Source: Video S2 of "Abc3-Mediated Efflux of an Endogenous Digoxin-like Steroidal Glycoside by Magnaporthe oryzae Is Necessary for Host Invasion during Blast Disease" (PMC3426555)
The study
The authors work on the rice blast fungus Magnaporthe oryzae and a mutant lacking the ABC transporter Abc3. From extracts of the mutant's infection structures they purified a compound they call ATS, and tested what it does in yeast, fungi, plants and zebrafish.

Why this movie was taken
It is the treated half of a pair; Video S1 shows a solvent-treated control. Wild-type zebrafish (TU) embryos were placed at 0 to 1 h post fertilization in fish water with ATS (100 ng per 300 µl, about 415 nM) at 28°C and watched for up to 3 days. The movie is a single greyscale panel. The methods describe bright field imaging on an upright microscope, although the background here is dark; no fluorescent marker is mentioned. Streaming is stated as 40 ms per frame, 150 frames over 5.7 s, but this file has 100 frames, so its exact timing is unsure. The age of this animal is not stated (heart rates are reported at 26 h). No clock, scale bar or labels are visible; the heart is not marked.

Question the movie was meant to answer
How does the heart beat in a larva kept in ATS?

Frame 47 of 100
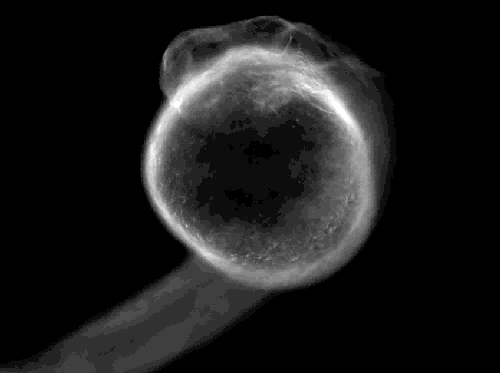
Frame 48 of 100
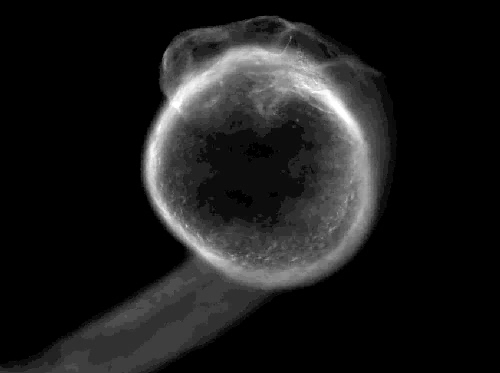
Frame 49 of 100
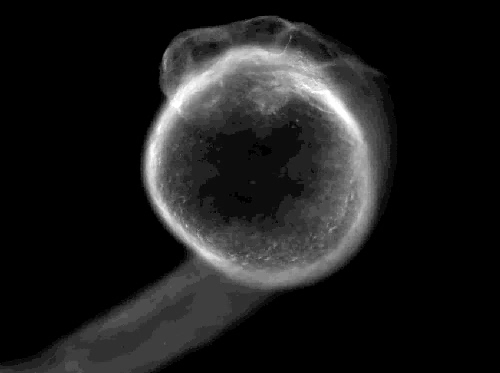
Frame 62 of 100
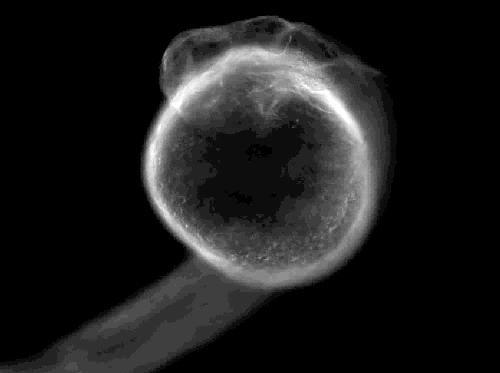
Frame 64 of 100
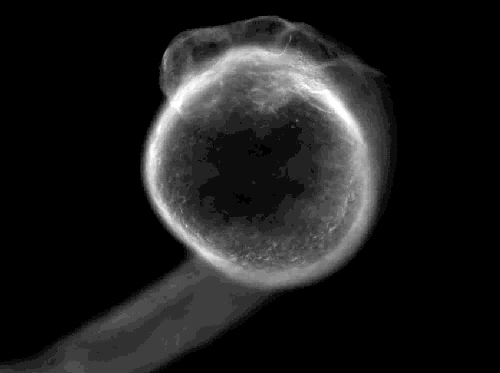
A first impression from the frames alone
A single whole-tissue pause in an otherwise even beat, with the former pace resumed at once. Seen: extensions recur every three or four frames from 3 to 52, then the tissue stays compact until a full V opens at 62; afterwards the spacing is again three or four frames. From my frame list, the mean period is 49/13 = 3.8 frames before the gap and 37/10 = 3.7 after it, so no warm-up or catch-up is resolved. The gap is about 2.7 periods, and no small twitch or partial wall movement is seen within it. Inference: the trigger probably stopped and reset. A steady pacemaker behind an exit block should give a near-whole number of periods, although one-frame sampling error makes this distinction moderate (about 2.4 to 3.0 periods), so two or three blocked beats are not excluded. The solvent control is noted as having no comparable pause. This is one event in one embryo.

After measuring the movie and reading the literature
A single pause in one treated fish heart
In one zebrafish embryo kept in a fungal digoxin-like compound, the visible heart wall stopped moving once, for about two and a half to three beat lengths, then resumed at the same average pace; the movies cannot show whether its pacemaker stopped or whether the compound was the cause.

What cannot be tested comes first. The movie shows wall motion, not excitation; its frames carry no times; and there is one embryo per treatment. So neither the mechanism of the pause nor a role for ATS can be settled here.

What is seen is clear. A patch where the head meets the yolk beats 25 times. Of its 24 intervals, 23 last three or four frames and one lasts ten, from 52 to 62. Through frames 54-61 the patch stays near its rest shape, while even the weakest beat moves it nearly twice as far. No part of the visible patch twitches, and the frames are distinct images. When I planted eight still frames elsewhere in this movie, the measurement found them at all 75 positions.

The first reader inferred that the trigger stopped and reset, because the gap was not a whole number of beats. The best fit is 2.5 periods. But ordinary beats vary: among 19 sums of three successive intervals one was as short as 9.57 frames, matching the gap, while no sum of two came close. One blocked beat is unlikely; two are not excluded. I call stop-and-reset against block even. The mean pace returns at once, yet later intervals are more scattered than earlier ones, so "even beat resumed" is only partly right.

One of three trunk jolts falls shortly before the pause; the other two are not followed by one. The file's timing also disagrees with the Methods: the stated 5.7 s would hold about eight beats at the reported rate.

The solvent embryo shows no comparable stop, but this is weak evidence. It beats every 2.27 frames, near the sampling limit. A stop of eight frames would be noticed there in 77-100% of positions, but one of equal length in beats in only 15-32%.

The paper's passages give only mean rates. The figures opened hold no heart data, and the supplement with the heart plot was unavailable. Sinoatrial pauses were reported in 39 of 381 gene-edited two-day zebrafish embryos without this compound, and drugs can cause sinus pauses in isolated zebrafish hearts. What remains new is only the setting.

Verdict: one real pause, well measured, of a known kind. Longer, timestamped, faster recordings of many treated and solvent embryos, with calcium or voltage at the inflow end, are needed before anything is said about pacemaker arrest or ATS.

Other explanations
1. Exit or conduction block of two beats: about 50% of real-pause cases. For: 1 of 19 three-interval sums fits; the inflow region is not resolved. Against: that match is at the extreme edge; no partial movement.
2. Capture or file artefact: about 12%. For: at the reported 84.6 beats/min, 5.7 s holds about 8 beats, yet this file has 25. A burst of fast frames cannot be ruled out. Against: distinct frames; even spacing on either side.
3. Beats falling between frames: about 3%. Against: 25 of 25 beats were visible, so two misses in a row are unlikely. If the true rate exceeds the sampling limit, the stop stays but its length in beats is unknown.
4. Trunk movement as trigger: about 10%. For: jolt at 46-47. Against: jolts at 37-38 and 93-94 have no pause after them.
5. Ordinary irregularity of an early heart, or handling: at least as likely as ATS. Sinoatrial pauses occurred in 10.3% of 2-day gene-edited embryos without ATS.

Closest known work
Nearest: PMC7367351 (passages opened). Sinoatrial pauses (>3 x median interval) in 39 (10.3%) and arrests (>2 s) in 36 of 381 CRISPR-targeted embryos at 2 dpf. Same: a brief whole-chamber stop in a live embryo. Differs: older, gene-edited, no glycoside; our gap of 2.5 periods falls below their pause cut-off.
PMC8919049 (passages opened): drug block of pacemaker currents gives irregular beats, and combined block gives long sinus pauses with bursts, in isolated zebrafish hearts. Differs: isolated hearts, other drugs, repeated long pauses.
PMC2664803 (passages opened): terfenadine makes beat intervals more variable at 52 hpf. Differs in drug and pattern.
PMC7785991, PMC9642998, PMC3004167 (abstracts only): sinus arrest or sick sinus in zebrafish, and sinus or AV node defects in oleander poisoning.
Left as new: only the setting, one pause in one early embryo under ATS. No such report found in the searches.

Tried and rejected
Duplicate or frozen frames: none found. Whole-body drift: no shift above 0.3 pixel in five regions, though local rim jolts exist. Brightness change: normalising leaves 2.5 periods. Control as a skipping heart: its regular 5-frame gaps fit a steady 2.27-frame rhythm sampled near its limit (R2 0.55; shuffled at most 0.20), though not proven. My own claim that the gap excludes whole-number block failed the interval-sum test. My claim that a stop like this could not be missed in the control also failed: detection depends on threshold and length. Failed steps: first crop missed the heart; registration keyword error, redone; planted-pause code error, redone.

